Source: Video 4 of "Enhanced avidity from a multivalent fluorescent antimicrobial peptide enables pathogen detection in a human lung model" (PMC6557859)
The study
The authors make a three-branched version (NBD-UBIdend) of a peptide fragment of ubiquicidin, carrying the dye NBD, and test it as an imaging probe for bacteria and fungi in vitro, in sheep lungs and in explanted human lungs. NBD is designed to be dim in water and brighter in hydrophobic surroundings such as a bacterial membrane.

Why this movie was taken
It belongs to the tests in ventilated ex vivo sheep lungs kept at 37 °C. The printed label reads "NBD-UBIdend, MSSA" (methicillin-sensitive Staphylococcus aureus). Bacteria were instilled into a lung segment through a bronchoscope; more than 1 h later the probe (2 µM in the matching figure) was instilled and the distal alveolar region was filmed through a 1.5 mm optical fibre (endomicroscopy, 488 nm excitation). Other segments received PBS, other bacteria or the single-chain probe. Single panel; green is fluorescence excited at 488 nm, with no separate bacterial marker. The paper reports green elastin autofluorescence in human lung tissue. Scale bar 50 µm; frame interval not stated.

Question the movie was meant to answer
What fluorescent signal is seen in a segment given S. aureus and this probe, and how does it look over time?

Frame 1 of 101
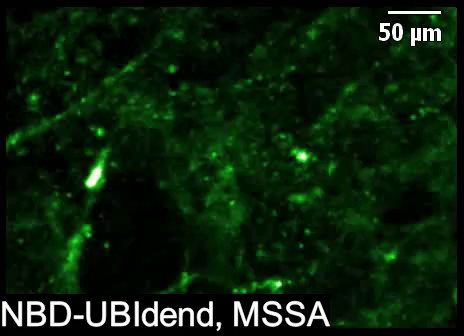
The distal sheep lung is a foam of thin-walled air sacs, held open by elastin fibres that stretch and recoil with each ventilated breath. Fluid lines the walls, and alveolar macrophages normally patrol there and engulf inhaled bacteria. *S. aureus*, a roughly 1 µm coccus that often clusters, was instilled here more than an hour before the probe. NBD-UBIdend is cationic, so it should be drawn to the anionic bacterial envelope; NBD should then brighten as it enters the hydrophobic membrane, letting bound bacteria stand out without washing.

In this frame the tissue already carries both structural and punctate signal. Long strands, one bordering a dark gap about 100 µm wide that is probably an airspace, fit elastin, whose autofluorescence the paper reports in human lung. Many small dots scattered among and beside the strands are candidates for labelled cocci or clusters, since a fibre bundle would blur a single bacterium into a larger spot. The brightest body, some 20 µm long and lying along a strand, is far too large for one coccus; it could be a bacterial clump, a loaded macrophage, probe aggregate or dense elastin. Without a bacterial marker or the PBS segment, one frame cannot assign these signals; whether dots move independently of the strands will help.

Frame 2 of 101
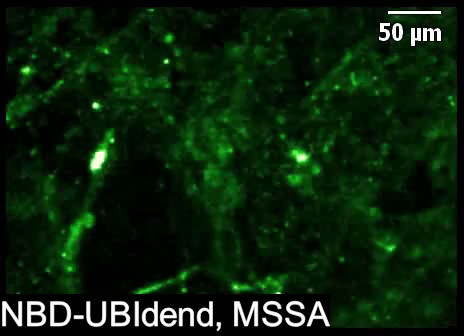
The lung tissue is being displaced and stretched, by a ventilated breath or by the fibre tip pressing or slipping on it, and this tests which signals are anchored. The alveolar walls shift together but unevenly. The long strand and several dots near it move about 25-30 µm, the large bright body about 17 µm, and the strand segment below that body about 10 µm, so the spacing between them widens. Fibre drift alone would shift everything almost equally, so the tissue itself is probably deforming, as elastin-rich walls would.

Most bright dots that can be matched travel with nearby strands, so they are probably attached to or held within the wall. That fits adherent cocci, but also cells or tissue autofluorescence. One bright spot across the airspace keeps its place to within about 3 µm while its dimmer neighbours close in on it by nearly 20 µm, so it may lie at another depth or be stuck to the fibre tip. The tissue signal rises by about a tenth as dots brighten or appear; a change of focal plane explains that at least as well as new probe binding.

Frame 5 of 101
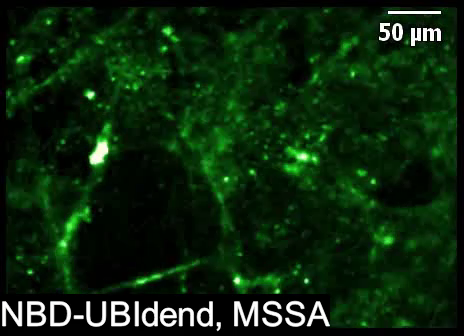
The alveolar walls shift more slowly than in the first stretch, and a different layer of the lung comes into view. Structures left of the large airspace move about 6-12 µm, and so do the dimmer bodies across it, which rise about 8 µm to meet the bright spot there. That spot itself stays within about a micrometre or two, so the "cluster" now seen around it mixes moving tissue with something that does not follow the tissue, perhaps material on the fibre tip. The wall between them sharpens into a thin strand, outlining an airspace roughly 120 µm wide; a second, smaller airspace also gains a clearer edge.

Dozens of dots, one to a few micrometres across, now stand out in the tissue, especially around that cluster. This fits *S. aureus* cocci and clumps, but macrophage granules or probe aggregates could look alike. The tissue signal climbs by about a tenth while the airspaces stay nearly dark. Because dots and walls brighten and sharpen together as the motion slows, better focus explains this more simply than fresh binding, though it does not exclude some. The dark airspaces either hold air or contain fluid in which unbound NBD is dim. The large body stays on its strand, which supports attachment but not its identity.

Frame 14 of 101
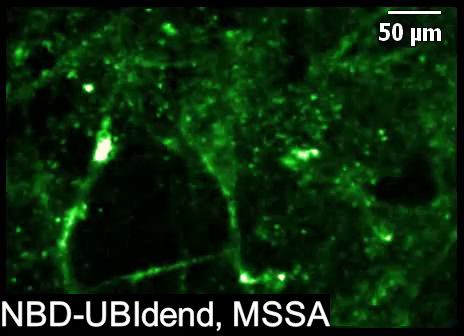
The lung settles into a near-still phase. Most of the small shift, about 5 µm at the wall between the airspaces, occurs in the first frames and then almost stops, as tissue would when it relaxes against the fibre tip or rests between ventilator strokes. The wall sharpens into a continuous arch, and the thin strand crossing the foot of the airspace now visibly meets it. This fits a connected, elastin-rich framework around one alveolus or duct, revealed by a slight change of depth.

With the tissue this quiet, the large body nearly keeps its place, and a field of dots about 50 µm across persists beside the bright cluster. That stability favours attached or engulfed cocci over freely drifting ones, though fixed autofluorescence would behave alike. The cluster's brightest spot again stays put while the parts beside it still creep about 7 µm with the tissue, so its steadiness may come from contact with the fibre. A few other dots, including one beside the wall, vanish within a few frames, through loose attachment or loss of focus. The tissue signal rises by a further 8% or so and then levels off as the motion dies away, while the airspace stays dark, which fits settling focus; a small contribution from probe uptake cannot be ruled out.

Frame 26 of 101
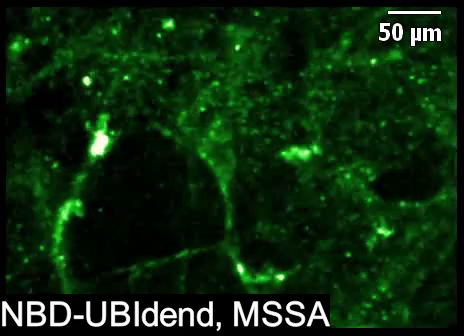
The lung holds still for most of this interval and then starts to move again by its end, in the same direction as before. Breathing would be expected to alternate stretch with recoil, so fibre slip or creep is at least as likely a cause as a new ventilator stroke. The large bright body shifts about 7 µm with a neighbouring bright spot, and the wall's junction with the crossing strand moves too. At the wall's foot, one bright spot moves 8-10 µm while its partner stays put, so the link between them lengthens and bends, as flexible, elastin-rich tissue could. The cluster also separates its members: its outer parts rise 4-8 µm, while its brightest part moves only a few micrometres. The main airspace does not clearly widen.

Many dots beside the cluster fade as the tissue moves, which suggests they left the focal plane rather than lost probe. Before that, a dot appears beside the large body while the wall is still, lasts about six frames and is lost as motion resumes. A loosely held coccus or slight refocusing would explain it better than stable new binding. A faint dot in the dark airspace stays fixed as the walls shift, so it may sit on the fibre tip.

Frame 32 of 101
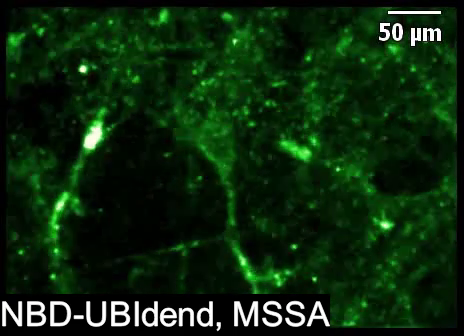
The lung tissue moves in two short pulls separated by a slow creep: one continues at the start of the interval and the other comes in its last step, and each accounts for roughly a third of the total. Both go the same way as earlier shifts, with no recoil between them, so they need not be breaths. The large body moves about 8 µm and its bright neighbour about 10 µm, widening the gap between them slightly, and the main airspace opens by several micrometres. The strand below the large body sharpens into a continuous link to the hooked wall segment, strengthening the case for attachment without identifying the body.

The elongated cluster seems to turn by about 30°, but only its outer parts rise, by about 8 µm with the tissue; the bright part between them stays where it was. Tissue-held bodies are therefore probably sliding past a point fixed to the fibre, rather than one clump rotating.

Dots around the cluster sharpen again early on, then many fade, which supports changing focus over probe loss. Elsewhere, a dot flanking the large body vanishes at once, and another beyond it lasts only a few frames, so neither shows lasting new binding. The faint airspace dot stays fixed again, favouring the fibre tip.

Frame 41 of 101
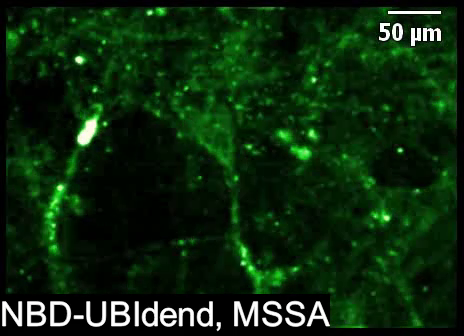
The lung tissue moves most in the first few frames and then slows, and the main airspace goes on widening slightly. Its two walls move apart by about 4-7 µm, so this stretch probably pulls the alveolus open, although a new depth through a curved wall could look similar. The large body travels about 7 µm with its strand, still apparently attached. The hook at the wall's bend is left standing in the airspace as the wall moves off, so it is probably pinned by the fibre tip or held at another depth.

The wall opposite the arch becomes a row of beads a few micrometres across from the first few frames onward, and the crossing strand dims while some dots along it persist. Separate particles on the walls would explain both, which makes adherent *S. aureus* plausible, but uneven elastin or probe deposits could also look beaded. The cluster resolves into three parts: two have risen 6-9 µm with the tissue, while the third stays in place. They are therefore separate bodies, not one clump.

A dot beside the large body persists for several frames, and another appears late in the smaller airspace and stays still. Refocusing, arriving cocci or new binding could explain them; the overall signal is steady or slightly falling, which gives no sign of ongoing probe uptake.

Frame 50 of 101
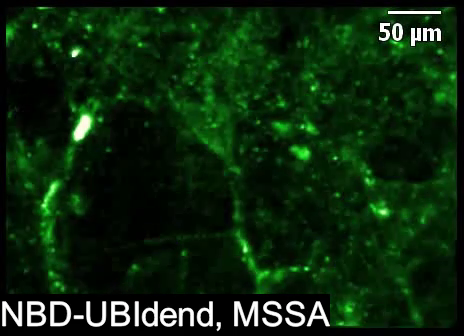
The lung tissue rests for about half the interval, then shifts in one brief pull and slows again, once more in the direction of the earlier pulls. The large body travels about 6-7 µm and its bright neighbour about 8 µm, and the main airspace widens by several micrometres more. The small dot flanking the body reappears beside it after the pull, so it is probably attached; in between, it dims and returns within a frame or two. In this kind of fibre imaging, labelled bacteria are known to "twinkle" as they cross fibre cores and the focal plane [PMC5755507], although any small bright particle could do so.

The cluster's two upper parts move about 5-8 µm while its lowest part moves 1 µm or less. The upper two are therefore probably clumps or cells carried by the tissue, and the lowest is more likely held by the fibre tip. The hook left in the airspace is equally still.

The upper part of the beaded wall blurs into a continuous band before the main pull, and the crossing strand loses its bright dots while its line persists. Beads on a wall at another depth would explain this, so the beading alone cannot identify cocci. The dot in the smaller airspace disappears during the pull, through detachment or loss of focus. No general brightening suggests further probe binding.

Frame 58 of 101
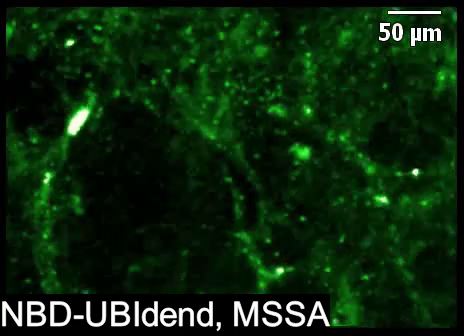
The lung tissue rests, then is pulled again late in the interval, in the same direction as every earlier pull, and it strains more locally than before. The tissue around the cluster's two upper parts moves about 16 µm, twice as far as the large body on the opposite side of the airspace, so the stretch is uneven. The cluster's lowest part hardly shifts while everything around it passes, as material stuck to or pinned by the fibre tip would. The large body moves about 7 µm, tilting with its strand, which again points to attachment.

The wall between the airspaces opens into two strands around a dark, narrow space as the pull builds. It is therefore probably two overlapping fibres or septal layers, or one septum sliding away from material held by the fibre, parted by stretch or by a change of depth. The crossing strand almost disappears, which suggests that depth did change.

Two very bright spots, one at the wall's foot and one at the smaller airspace's rim, stand out only at the end. Cocci moving into focus, arriving bacteria or probe aggregates could explain them; such abruptness argues against gradual probe uptake.

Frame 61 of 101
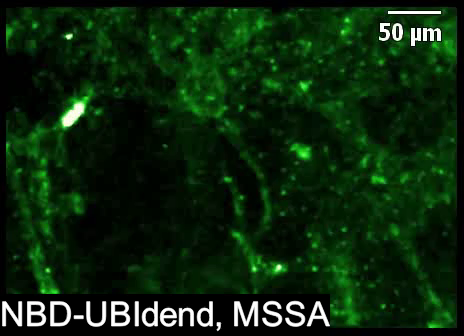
The lung tissue keeps stretching at a fairly steady rate, and its layers slide past each other. Breath or fibre drag could power this; nothing here reports airway pressure. The cluster's two upper parts travel about 25 µm while the lowest part stays put. The inner, dotted strand of the split wall is also nearly still, while the outer strand bows away and widens the slit. These fixed structures may be tissue pinned by the fibre tip or material stuck to it.

The strand below the large body also resolves into two that converge lower down, consistent with overlapping elastin fibres or septa, parted by stretch or by a change of depth. The body moves about 8 µm with its strand and stays drawn out along it, about 28 µm long, as a soft body held at both ends would.

The bright spot on the smaller airspace's rim dims and vanishes within two frames, arguing against stable binding in view; a coccus or aggregate leaving focus would also fit. No general brightening suggests further probe uptake.

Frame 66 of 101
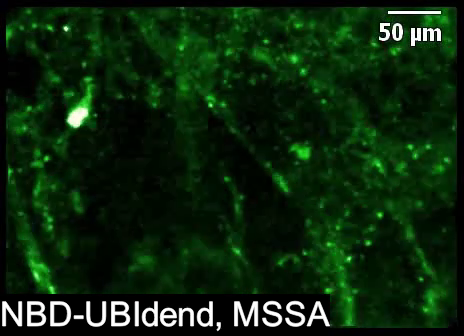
The large bright body, drawn out along its strand at first, shortens from about 28 to 22 µm and rounds up over a tail on its upper side, while the thin strand below it fades. Its centre drifts back about 4-5 µm, against the movement of the surrounding tissue. A soft cell or clump would behave this way if its lower tether slackened or let go, but tilt or the strand leaving focus could look similar.

The rest of the lung tissue keeps sliding. The outer strand of the split wall, bowed at first, swings outward and straightens early on, as an elastin-rich septum would under tension, although losing its lower end from focus could exaggerate this. The cluster's two upper parts travel nearly 30 µm at a fairly even pace, and the top of the outer strand moves with them. One part briefly becomes a short chain, then separate spots a few micrometres across, fitting clumped *S. aureus* or macrophage granules. The lowest part keeps its place and shape, as does the inner strand's upper spot, so both are more likely stuck to or pinned by the fibre tip.

The bright spot at the wall's foot resolves into a beaded thread, then fades, favouring changing depth over lasting new binding. A diffuse haze begins to show in the lower airspace, probably another wall nearing focus.

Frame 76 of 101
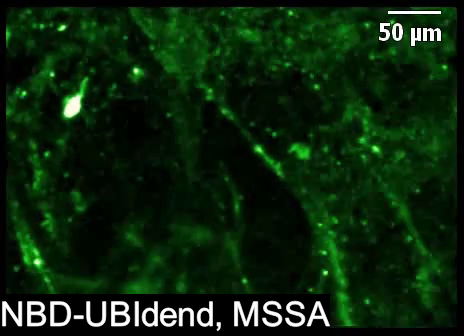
The lung tissue continues to slide and stretch, still without any recoil. Material on the outer strand travels about 15-20 µm along its length, while the large body moves about 10 µm, again in step with the tissue. The outer strand joins the lower wall as one smooth, continuous margin, as expected of an elastin-supported septum bordering an open airspace. The inner strand and the cluster's lowest part again stay put, so the split wall is probably a moving septum that has left pinned or fibre-attached material behind.

Beads on the lower wall give way early to a smoother band, and the cluster's upper parts can no longer be followed, fitting another change of depth. Diffuse signal also spreads over the airspace's lower end, probably an alveolar wall sliding in behind the open space, slightly out of focus. Beyond the large body, a patch appears, blurs and then sharpens into a compact spot as it travels about 14 µm. It is probably a tissue-held clump or cell coming into focus, rather than one gaining probe.

The body keeps its tail, but its outline alternates between round and tapered, so tilt or focus contributes to its shape. The field as a whole does not brighten.

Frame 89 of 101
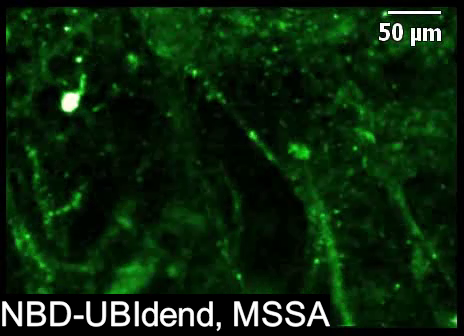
The lung tissue keeps sliding, but more slowly, as if the pull is tailing off or the fibre tip is holding the surface back. A bright spot on the outer septum travels about 14 µm, less per frame than before, and the large body moves about 5 µm with its tail. As the tissue slides, a broad, diffuse patch and hazy branching bands fill much of the airspace's lower end and grow clearly brighter. This is probably the wall behind the airspace moving into view; fluid holding unbound probe is less likely, because the haze has edges and branches.

Near the opposite side of the airspace below the body, separate fragments gradually join into a branched, beaded thread. A faint bridge appears first, then sharpens over about 35 µm. This looks like an existing septal edge or elastin fibre entering focus, with cocci, probe deposits or uneven autofluorescence as possible beads. A bright spot at the thread's top flares and fades within a few frames, so it shows no lasting binding.

The cluster's lowest part still stays put, as does the inner strand's upper stretch, but that strand's lower end moves about 7 µm. The inner strand may therefore be tissue pinned only above, rather than debris wholly stuck to the fibre. The spot beyond the body blurs again, supporting changing depth over probe uptake.

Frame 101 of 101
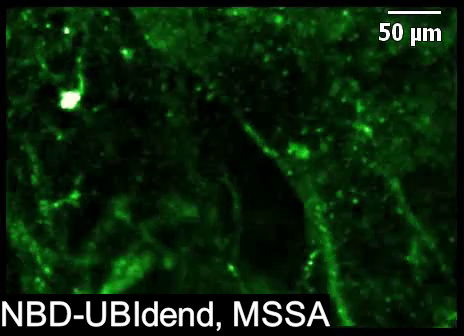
The lung tissue keeps creeping to the end of the movie without a recoil. Every shift since the first frame has gone broadly the same way, so the fibre tip slipping or dragging on the surface explains the record better than breathing, although a very slow ventilator stroke cannot be excluded. The outer septum slides about 7-10 µm, and so does the spot beyond the large body, which sharpens again. The body itself shifts only about 2 µm and keeps its tail. The branched thread's junction with the septal edge moves about 10 µm while its far end hardly moves, so it tilts as a flexible, anchored fibre or septal edge could. The inner strand again slides only at its lower end, supporting pinning above. The hazy wall at the foot of the airspace stays bright.

A short beaded row beside the outer septum repeatedly fades and returns from frame to frame, as small attached particles crossing fibre cores and the focal plane would; labelled bacteria are known to twinkle this way in fibre imaging of lung [PMC5755507]. Throughout the movie, tissue-held puncta persist, and the overall signal ends close to where it began, consistent with *S. aureus* labelled before filming. Macrophage granules, probe deposits and autofluorescence remain alternatives that a bacterial marker would be needed to separate.

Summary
The distal lung is a foam of air sacs whose elastin-rich walls stretch as it is ventilated. Instilled *S. aureus* can settle on these walls or be engulfed by macrophages, and NBD-UBIdend should brighten where it enters bacterial membranes. Strands, probably mostly autofluorescent elastin, and many puncta were already bright at frame 1. The tissue jumped up to 30 µm by frame 2, settled by frame 14, moved in short pulls (near frames 26, 32, 47 and from 56), then slid more steadily, slowing after about frame 76. Almost all of this went one way, without recoil. A comparable ventilated lung was given 12 breaths a minute [PMC7485201] and such fibres are often read at 12 frames/s [PMC5755507]; if both held here, the movie would span more than one breath. Fibre slip or drag therefore looks likelier than breathing, but the frame interval is not stated.

The large bright body travelled about 75 µm, whereas one bright clump stayed within a few micrometres from frame 1 to the end, probably stuck to or pinned by the fibre. From about frame 58, a moving septum left a nearly stationary strand behind, and later a hazy wall slid into the lower airspace. Overall signal rose by about a third to frame 18 as the tissue settled and sharpened, then fell back to its starting level by frame 101. Focus and the tissue in view explain this most simply; bleaching or a little early binding cannot be excluded.

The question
The movie largely answers what is seen, but not what it is. The segment shows scattered puncta, one to a few micrometres across, among strands and over a diffuse background, with a few larger, brighter bodies. Frame 14 shows the puncta well, and frame 50 shows dots along the walls. Many move with the tissue, and puncta remain at frame 101, although individual ones twinkle or come and go with focus. This fits *S. aureus* labelled before filming, singly or in clumps.

The paper's companion movies support that reading. By the same count, this movie has about 117 round puncta per field (median), the one labelled control with this probe about 34, and the linear peptide with MSSA about 20; separately dyed MSSA also appear as puncta. Each is one field and display scaling is not matched, so this is support, not proof of selectivity. The control also contains strands, a mass about 50 µm across and a compact bright spot, so such large bodies need no instilled bacteria. This movie alone has no bacterial marker or pre-probe view, and the saturated large body hides changes in its own brightness.

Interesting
1. Between frames 61 and 66 the large body shortens from about 28 to 22 µm, drifts back against the moving tissue and rounds up over a tail, as the strand below it fades. A soft cell or clump released from tension would do this; tilt or focus is the alternative. It could be a macrophage, with or without bacteria, a clump or a probe deposit. Confidence in attachment is moderate to high, in release low to moderate, in identity low. Co-imaging labelled *S. aureus* with a macrophage marker would test this.

2. Walls and threads often look beaded (frames 41, 50 and 101). *S. aureus* surface proteins bind elastin in other work [PMC7480013], so cocci may collect along fibres; uneven autofluorescence or probe deposits are alternatives. Confidence is low. Compare puncta along and away from fibres in infected and control segments, using labelled bacteria.

3. One clump and the upper inner strand stay put while septa slide past (frames 50 to 101). Material held by the fibre could be mistaken for stable binding in tissue. Confidence is high for the clump's stillness, moderate for its cause and for the strand. Cleaning or repositioning the fibre, with airway pressure recorded, would separate residue, pinned tissue and breathing.

